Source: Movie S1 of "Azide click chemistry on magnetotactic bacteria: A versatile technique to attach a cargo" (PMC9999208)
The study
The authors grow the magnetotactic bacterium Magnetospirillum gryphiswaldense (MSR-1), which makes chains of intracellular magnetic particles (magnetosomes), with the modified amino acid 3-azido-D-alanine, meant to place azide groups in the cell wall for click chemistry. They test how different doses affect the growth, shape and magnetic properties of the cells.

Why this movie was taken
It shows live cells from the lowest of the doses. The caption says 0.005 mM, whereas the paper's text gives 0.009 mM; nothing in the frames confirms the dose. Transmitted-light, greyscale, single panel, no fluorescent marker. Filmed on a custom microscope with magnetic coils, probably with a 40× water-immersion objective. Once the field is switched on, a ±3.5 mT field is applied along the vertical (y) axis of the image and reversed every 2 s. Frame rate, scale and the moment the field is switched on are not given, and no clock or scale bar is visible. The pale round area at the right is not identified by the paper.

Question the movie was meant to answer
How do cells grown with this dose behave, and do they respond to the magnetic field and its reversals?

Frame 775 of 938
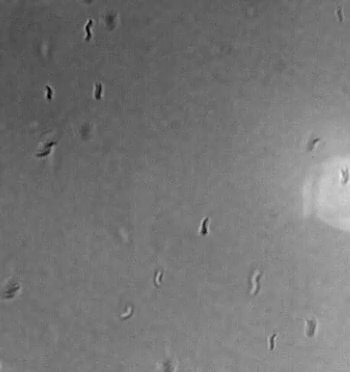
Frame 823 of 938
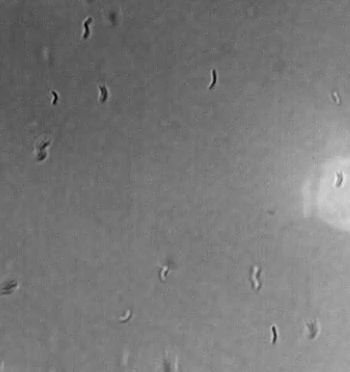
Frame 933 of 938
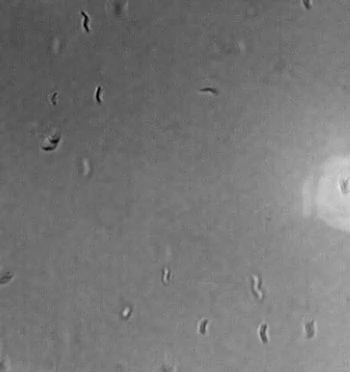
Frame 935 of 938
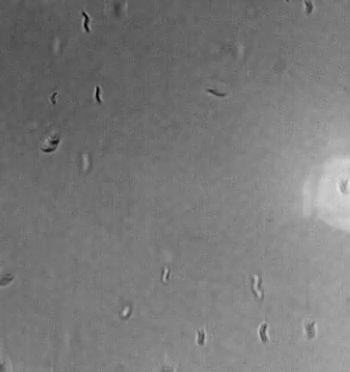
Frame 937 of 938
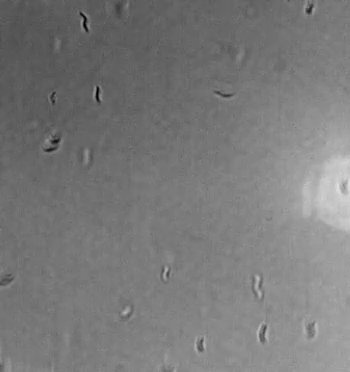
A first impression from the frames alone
A swimmer travels across the field and is not turned by the ninth reversal: no dipole, or a dipole lying across the body?. Frames: the cell starts oblique (883), becomes nearly crosswise (910) and stays so to 937, through the reversal near 917, while neighbours align. Known: magnetosome loss occurs spontaneously in this species, and the chain normally lies along the cell axis. Inference: lack of a chain is the simplest reading. A less obvious one is a displaced chain or cluster whose moment points across the body. Such a cell would be held crosswise, and could answer a reversal by rolling half a turn about its long axis without changing course. The drift from oblique to crosswise would fit, but the changing body curve at 933-937 suggests ordinary rolling and weighs against a locked transverse dipole.

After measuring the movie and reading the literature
One swimming cell ignores the magnetic field reversal
Among magnetic bacteria that line up with a magnetic field, one fast swimmer moved almost crosswise to it on a gently curved path and did not swing round when the field reversed, most simply because it carries little or no magnet.

The tests that would settle this are missing: no chain was imaged, the field axis was never rotated, and the cell met only one reversal. What follows rests on one cell.

Magnetospirillum carries a chain of magnetic crystals along its body and swims as a compass needle. In this movie the field is vertical, comes on near frame 101 and reverses nine times, the last near 919. One swimmer enters at the left about frame 881 and crosses the upper field on a smooth arc, going from 25 deg above crosswise to about 10 deg below. It is the only 1 of 67 moving tracks with a body axis more than 40 deg off the steady field.

Keeping course through a reversal is not itself unusual. Of 11 motile tracks spanning a reversal here, 7 change course by less than 40 deg. Three of those flip the body and then swim on the other way round; others lie along the field and show no visible flip. The focal cell differs because it lies crosswise, where a lengthwise magnet feels the greatest torque, and still does not swing. A neighbour turns 61 deg in two frames; this cell's turn rate changes by under 1 deg per frame. Its lengthwise moment is thus inferred to be about 1-2% of the neighbour's, consistent with none. Its gentle curving resembles that of cells before field-on.

A strong magnet across the body should hold it crosswise; it passes through. Its wobble is equal before and after the reversal. The bend changes sign at 919-921, but it did so earlier too. Two measurements cut the other way: the cell slows to under half speed at 915-919 and its path straightens. Comparable slowing occurs in about a fifth to a quarter of segments away from reversals, so I do not count it as a response, yet a weak sideways remnant is not excluded.

No other movie shows a crosswise swimmer passing a reversal (0 of 2). One blurred oblique cell in Movie S2 leaves too early. With no untreated movie, a link to azide cannot be tested.

The paper averages 12 turning cells per dose and bulk Cmag and gives no non-responding fraction; the Fig. S1 picture could not be opened. Spontaneous loss of the magnetic phenotype in this species is stated in PMC7908775. What remains is a filmed example of a probably non-magnetic cell, cause unknown.

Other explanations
1) Strong magnet across the body: about 2%. For: near-crosswise, slowdown at the reversal, body bend changes sign at 919-921. Against: heading passes through crosswise and settles about 10 deg beyond; a normal-sized transverse moment would remove the initial 25 deg offset within a few frames (inference); axis wobble 8.5 deg before and 7.9 after, so no sign of roll locking; the bend had changed sign earlier, and runs of 5 or more same-sign frames occur in 56% of 210 comparison tracks, though two such runs in one track, as here, occur in only 17%.
2) Weak transverse or tilted remnant, or a chain turned inside the cell (seen in immobilised AMB-1, PMC5955880): about 9%. Not excluded.
3) Normal magnet, hidden by geometry, sticking or flow: about 3%. Against: projected length stays 13-19 px, it swims along its own axis at up to 5 px/frame, and nearby cells stay put. Unstable antiparallel balance could explain along-field cells that show no flip, not a crosswise one.
4) Tracking or splice artefact: below 1%.

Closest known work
Nearest: PMC7908775 (passages opened): M. gryphiswaldense spontaneously loses the magnetic phenotype during subcultivation (citing Schubbe 2003, Ullrich 2005, not opened). Same: non-magnetic cells arise in this species. Left as new: only a filmed example, with no chain imaged.
PMC5472611 (passages opened): 265 single MSR-1 cells by rotation, mean 2.4e-16, minimum 0.58e-16 A m2; responders only.
PMC12912731 (passages opened): MSR-1 chain length varies widely between cells (CV 96% microaerobic); no swimming test.
PMC3540082 (passages opened): 6 of 150 MV-1 cells have opposed sub-chains that could cancel; other species.
PMC5955880 (passages opened): applied field turned chains inside immobilised AMB-1; other species, not swimming.
A paper on dipole-axis misalignment in MSR-1 is remembered only; search 25 did not find it.

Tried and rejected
First automatic track jumped to a stationary cell. Roll flip at the reversal: bend changes occur earlier and in other cells. Slowdown as a magnetic response: dips are common away from reversals. My earlier statement that most tracks turn 150-180 deg holds for S2 (35 of 41) and S3 (26 of 34) but not for this movie (3 of 11); corrected. Other oblique tracks: main 781-829 responds at 839; S2 879-893 is finishing a turn after 861; slow 41-deg S2 tracks were not treated as swimmers. Keyword searches for non-responders in PMC5472611 and PMC3861366 found no match.

